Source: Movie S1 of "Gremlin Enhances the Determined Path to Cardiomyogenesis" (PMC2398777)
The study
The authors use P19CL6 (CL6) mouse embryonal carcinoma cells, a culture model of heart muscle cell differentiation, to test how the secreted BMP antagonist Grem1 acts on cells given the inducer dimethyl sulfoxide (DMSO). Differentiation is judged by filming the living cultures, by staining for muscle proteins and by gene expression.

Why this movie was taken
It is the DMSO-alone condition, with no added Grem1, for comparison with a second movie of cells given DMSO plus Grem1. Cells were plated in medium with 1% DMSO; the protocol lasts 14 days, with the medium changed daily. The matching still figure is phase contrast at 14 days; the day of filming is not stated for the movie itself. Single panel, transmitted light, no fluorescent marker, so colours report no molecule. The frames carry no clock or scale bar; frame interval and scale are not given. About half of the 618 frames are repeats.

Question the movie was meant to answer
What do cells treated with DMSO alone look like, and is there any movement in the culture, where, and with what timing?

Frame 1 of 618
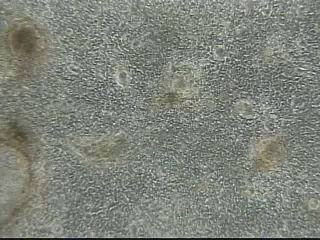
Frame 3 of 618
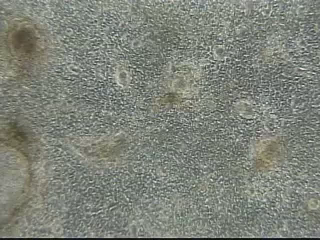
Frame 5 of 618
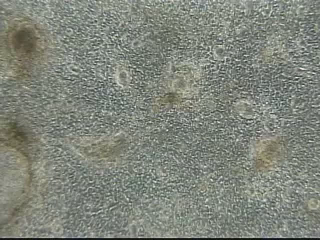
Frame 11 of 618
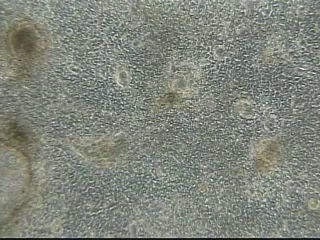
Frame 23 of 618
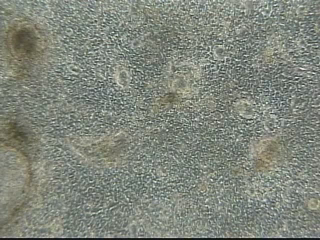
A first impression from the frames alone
The DMSO-only culture already contains many independent beating sites. My notes record at least fourteen separate sites twitching repeatedly, each by a few per cent of a cell width and fading within about one cell width. At low magnification, or in stills like these contact sheets, the field looks motionless and could be scored as non-beating. If these are cardiac cells (inference, no marker), DMSO alone gives contractile cells but not a connected tissue. A treatment that raises visible beating could then act on cell number, clustering or coupling, and not only on whether cells become muscle.

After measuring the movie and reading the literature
Control culture beats in about twenty separate rhythms
In the one filmed field given DMSO alone, which looks still, 40 small patches twitch in about 20 different rhythms, a few of them shared by several patches, while in the one filmed field with added Grem1 180 of 181 patches share a single rate.

No untreated movie, second DMSO field or marker in the movie was available, so cause and mechanism are untested and each condition rests on one field.

The DMSO-only culture looks still in stills, but it is not. With slow drift removed, rings, round cells and the crescent rim show repeated twitches, mostly with a fast rise and slow fall, while two quiet patches stay flat. Reversing time cuts such patches from 360 to 35, which noise, compression or drifting debris would not give. Local shifts are below one pixel, so contact sheets hide them.

A blind scan found 87 candidates, of which 40 twitch regularly. They sort into 20 groups by beat timing: 11 shared by two to seven sites and 9 single. Of 190 pairs of rhythms, 180 show no phase locking beyond shuffled beat intervals; 10 pass at 5%, about the chance number, and none survives correction. Intervals range from 12.7 to 44.7 kept frames. The first reader's many independent sites are therefore real, but some sites are linked. In the seven-site group the shared rhythm vanishes between patches, so pulling on a continuous sheet is unlikely there; for one pair and part of the crescent it remains possible. In the lower left, four rhythms are suggestively correlated, so local weak coupling is open.

The Grem1 field beats differently. The same pipeline gives 180 of 181 sites at one interval and 179 of 181 phase-locked. Its right half lags the left by a stable 6-11 of 19.3 frames: rate-locked, not simultaneous.

The best explanation is sparse cardiac islands with mostly separate pacemakers. Cardiac identity is inferred from the paper's staining: scattered troponin- and myosin-positive cells with DMSO alone, none in untreated cells. 'Contractile cells but not a connected tissue' holds for this field as a whole, not within the linked groups. Whether Grem1 acts on cell number, clustering or coupling cannot be told here; more muscle cells alone could join islands.

The paper reports beating with DMSO alone, outlines about six small colonies, plots about 2% beating area and describes clusters with Grem1; its Discussion already suggests more progenitors. Figs 3-5 add no beat timing. Separate heart cells keeping their own rhythm until joined is long known, and small independently beating regions have been mapped by video in another culture. What is new is only the count of rhythms and their sharing here: real, modest and largely expected.

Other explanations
1. Compression, repeated frames or keyframes: about 0.01. Rates differ by place, asymmetry reverses with time, quiet patches stay flat.
2. Drifting debris: explains streaks and probably many of the 47 failed candidates; about 0.02 for the 40 sites.
3. Passive pulling by one strong cell: unlikely for the 7-site group, where the rhythm vanishes between patches; possible for (220,48)-(216,68), where it stays at 0.33-0.66 along the path, and for part of the crescent (0.06-0.16). This would lower the number of contracting cells, not of rhythms.
4. Non-cardiac contraction: about 0.05; no marker in the movie, Fig. 2C/E argue for cardiac.
5. One connected tissue with conduction delays: about 0.01 for the whole field; rates differ 12.7-44.7 frames and lags slide, e.g. (300,192) against the 7-site group from about +10 to -1 frames.
6. Local weak coupling in the lower left: about 0.3.

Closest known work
PMC2398777 (source, opened): same cultures; scattered beating colonies, their area and clustering reported; rhythms not found.
PMC6895104 (opened, passages): video analysis of a spontaneously beating cardiomyocyte tissue finds 'small independently beating regions' and different frequencies within a culture; nearest method and result; other cells, one main contracting region.
PMC3123623 (opened, passages): separated cardiomyocytes have independent, uncorrelated rhythms and synchronise when joined, even through fibroblasts; primary cells in microchambers.
PMC517946 (opened): two isolated rat cells beat independently, then synchronise within 90 min of contact.
PMC8178324 (opened, passages): clusters share one interval, single cells vary widely.
PMC7096375 (opened, passages): P19CL6 with DMSO start beating by about ten days; no synchrony in passages read.
PMC13405318: search result only.
Left as new: the count of rhythms and their sharing in a DMSO-only P19CL6 field.

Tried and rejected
Plain temporal SD mixed beats with drift and debris. Dominant frequency alone could not separate similar rates. First displacement attempt failed on a software error, redone in a check. First coupling test: smallest p 0.007 of 190. Second, stricter on phase: smallest p 0.0004, still about 0.08 corrected; no coupling claimed, none excluded in the lower left. Rayleigh-type r alone was not used as proof, since near-equal rates give high r over 13 beats: (44,168) with the crescent has r 0.95 but p 0.013 and a lag sliding from 4-6 to about 2-4 frames.
Against my reading: four of the within-group matches are below 1.00; (120,24) displacement is near null; the cross-group upper tail slightly exceeds the null. In the Grem1 movie, two of twelve hand-chosen points gave erratic beat times, one quiet corner gave none, and one blind site (128,60) had another interval (14.0).
Beats per minute not given. My active area cannot be compared directly with the paper's percentages (smoothing and threshold differ).

